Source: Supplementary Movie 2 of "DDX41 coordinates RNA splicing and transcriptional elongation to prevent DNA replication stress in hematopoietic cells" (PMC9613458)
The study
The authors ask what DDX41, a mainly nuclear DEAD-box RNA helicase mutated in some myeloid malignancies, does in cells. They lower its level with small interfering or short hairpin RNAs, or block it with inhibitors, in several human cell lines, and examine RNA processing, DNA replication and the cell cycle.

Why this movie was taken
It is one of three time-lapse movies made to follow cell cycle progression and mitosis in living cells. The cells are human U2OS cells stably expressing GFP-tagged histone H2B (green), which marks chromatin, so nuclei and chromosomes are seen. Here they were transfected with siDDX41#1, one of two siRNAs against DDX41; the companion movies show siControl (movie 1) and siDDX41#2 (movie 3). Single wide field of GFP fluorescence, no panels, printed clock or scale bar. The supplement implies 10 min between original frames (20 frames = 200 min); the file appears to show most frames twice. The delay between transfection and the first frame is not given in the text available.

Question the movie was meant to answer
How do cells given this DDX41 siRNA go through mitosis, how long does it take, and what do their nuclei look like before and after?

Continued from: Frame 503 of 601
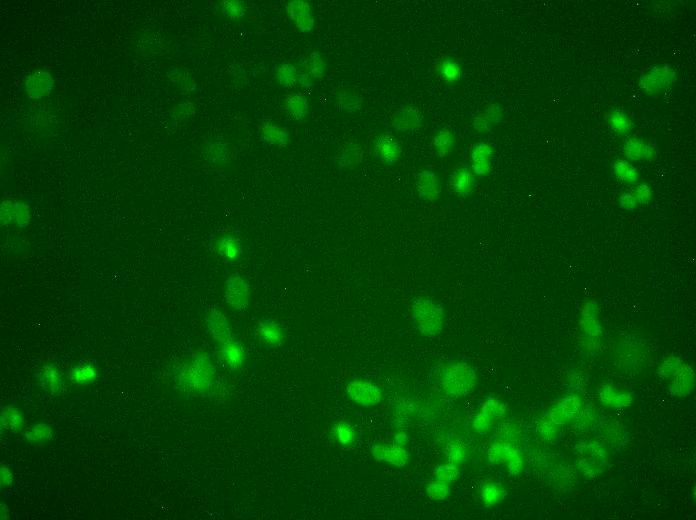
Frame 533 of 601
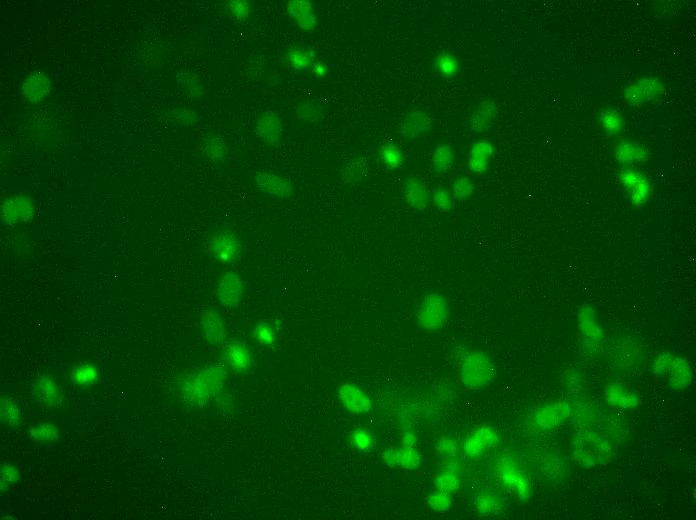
Death and division now diverge among neighbours. In the upper left group, the cell with at least three rounded nuclear bodies collapses within about 25 min into bright, unequal pieces that stay condensed and scattered for over an hour. This looks apoptotic and suggests that a cell can die as multinucleate interphase, about 6 h after leaving a 16 h rounded state, although multipolar mitosis is possible. The neighbouring daughters instead become larger, smooth ovals. On the right of the left-central colony, a hazy nucleus similarly compacts and sheds specks.

In the upper central colony, the nucleus condensed since before the last note gives way to two small chromatin bodies, nearly 3 h after it first rounded. They stay touching for about 2 h before moving apart as similar nuclei, so segregation succeeded, but slowly.

The clefted lower-right nucleus now forms a lobed ring around a pale centre. In other work, doughnut nuclei arise at mitotic exit when stable pole microtubules hold re-forming chromatin in a ring (PMC7072206). A horseshoe nucleus in the lower cluster brightens into a ragged band, perhaps condensing. Near the right edge, the two two-lobed nuclei rejoin and brighten together. The dense upper central body and lower left bar have now persisted for over 6 h and 5 h.

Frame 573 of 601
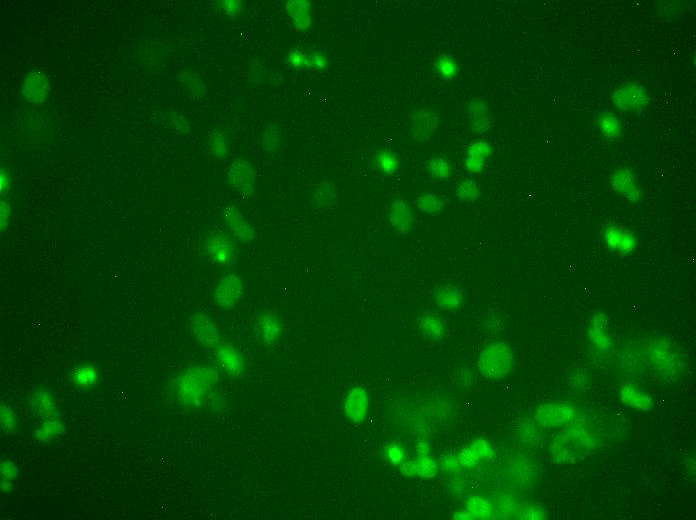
One more cell separates its chromosomes, and it is the formerly two-lobed cell that left the upper central colony. Its nucleus rounds, becomes clumpy and condenses, then splits into two similar-sized chromatin bodies about 80 to 90 min after the clumpy stage and 130 min after rounding. A nucleus that was lobed for many hours can therefore still segregate, with at most a modest delay. The large smooth central nucleus below it remains in interphase.

Near the right edge, the two rejoined two-lobed nuclei merge into one mass, which rounds, becomes hazy and brightens. If they shared a cell, this is a binucleate cell entering mitosis with both chromosome sets together. About 2 h later the mass turns abruptly into two dense, touching lobes with no gap between them, so collapse or failed separation is as likely as anaphase. The deeply indented right-hand nucleus also rounds within about 20 min and becomes a large, mottled haze, probably another mitotic entry.

The speck-shedding cell in the left-central colony softens into one hazy nucleus, which argues against simple apoptosis there. By contrast, the upper left fragments remain condensed, supporting death. The dense upper central body and lower left bar have now persisted for over 9 h and 8 h, increasingly favouring pyknosis. The ring nucleus opens and distorts without condensing.

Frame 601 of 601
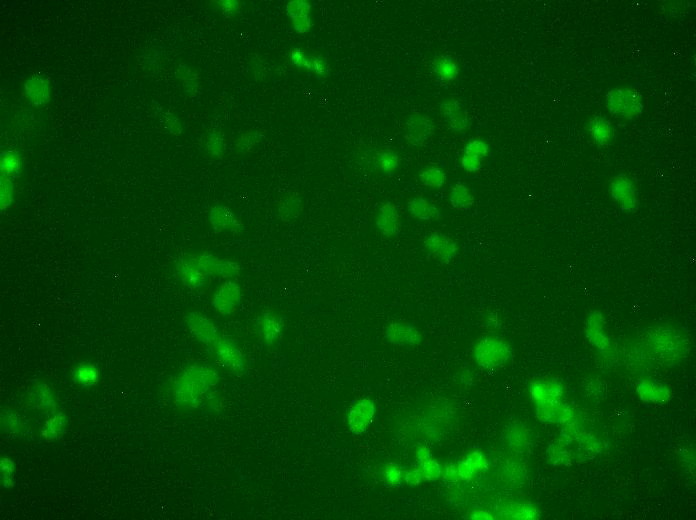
The last cells contrast a mitosis that succeeds with one that probably fails. Both daughters of the central cell decondense into similar-sized, elongated nuclei and move well apart over about 140 min, confirming segregation with no bridge resolved. One is bent and one becomes notched within hours, another sign that lobing can follow an apparently clean division.

The dense doublet leaves the right edge and drifts within about 20 min into the lower right group, as a rounded, weakly attached cell would. Its two masses stay bright and touching for about 150 min, neither separating nor decondensing, so failed separation or death fits better than anaphase.

The lower left bar has stayed condensed for over 11 h and the upper left fragments remain, supporting death. Other dense bodies, in the left-central, upper central and lower clusters and at the right edge, have lasted about 12 to 21 h, which no normal metaphase does. The ring nucleus stays deformed.

Overall, cells given this siRNA range from near-normal division to day-long rounding, single-nucleus exit and probable death, and the field gains no nuclei. In the siControl movie the count nearly doubles, and one fragmented cell and one lasting dense body show that occasional death is not unique to knockdown.

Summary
Histone H2B-GFP follows chromatin as it disperses in interphase, condenses for mitosis and decondenses in the daughter nuclei. The movie spans about 50 h. Most cells start in interphase, many already lobed. From about 5 to 16 h, several divide; the followed ones take 80 to 90 min from smooth nucleus to separated sets, but one takes about 190 min. After a clean division near 24 h I resolved no anaphase until about 41 h; two more cells separate at about 42 and 47 h. In between, cells round or condense and stay so. Two remain rounded for about 16 and 21 h, then spread as multilobed nuclei: one fragments about 6 h later, the other becomes a ring. Elsewhere chromatin breaks into unequal pieces, and six dense bodies persist for about 11 to 21 h, to the end. An automatic count finds 79 nuclei at first and 60 at the end, with overlap and focal loss contributing; the same count rises from 31 to 59 in siControl and stays near 50 with siDDX41#2.

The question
Cells given siDDX41#1 enter mitosis, and some segregate, but at 60 to 90 min, with slower cells at nearly 3 h or more (frames 105, 161, 211, 299, 503, 533 and 573), against 40 to 60 min in the siControl movie, where anaphases are also far more frequent. Others stay rounded or condensed for hours (211 to 447, 473 to 601), exit with one multilobed nucleus (447, 473) or probably die (411, 533). Haze in a rounded cell can hide condensed chromosomes, and pyknosis can mimic metaphase, so single fates stay uncertain. Nuclei before mitosis are smooth or lobed; afterwards they are oval, crescent-shaped, notched, multilobed or, in one cell, ring-shaped. At the start about a third of nuclei are clearly indented, about one in 25 in siControl and about a fifth with siDDX41#2. Both siRNAs thus differ from control in the same direction, which supports an effect of DDX41 loss, although each movie is one field.

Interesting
First, the long rounded states end either in multilobed interphase nuclei or in fragmentation. In other work, slippage and death compete during mitotic arrest (PMC3006339). Confidence that these cells were mitotic is moderate, because chromosomes rarely resolve. A cyclin B reporter with siRNA-resistant DDX41 would test this.

Second, the lower-right nucleus that became a ring around a pale centre (frames 473 to 601) came from a two-lobed nucleus that rounded near frame 185 and stayed so for about 21 h. In other work, doughnut nuclei form at mitotic exit around stable pole microtubules (PMC7072206). I am fairly confident of the shape and history but not of the mechanism. Labelled tubulin and centrosomes, imaged in three dimensions, would test it.

Third, lobes formed, deepened and sometimes smoothed during interphase, even in daughters of apparently clean divisions (frames 29, 211, 365 and 601), and a long-lobed nucleus still divided (573). In RPE-1 cells, nuclei left by mitotic slippage are soft and deformed by microtubules (PMC13672370), so earlier failed mitoses could contribute, as could a weak lamina. I am confident that shapes change, but not of the cause. Measure lamin A/C and B1, and briefly depolymerize microtubules in knockdown and control cells.

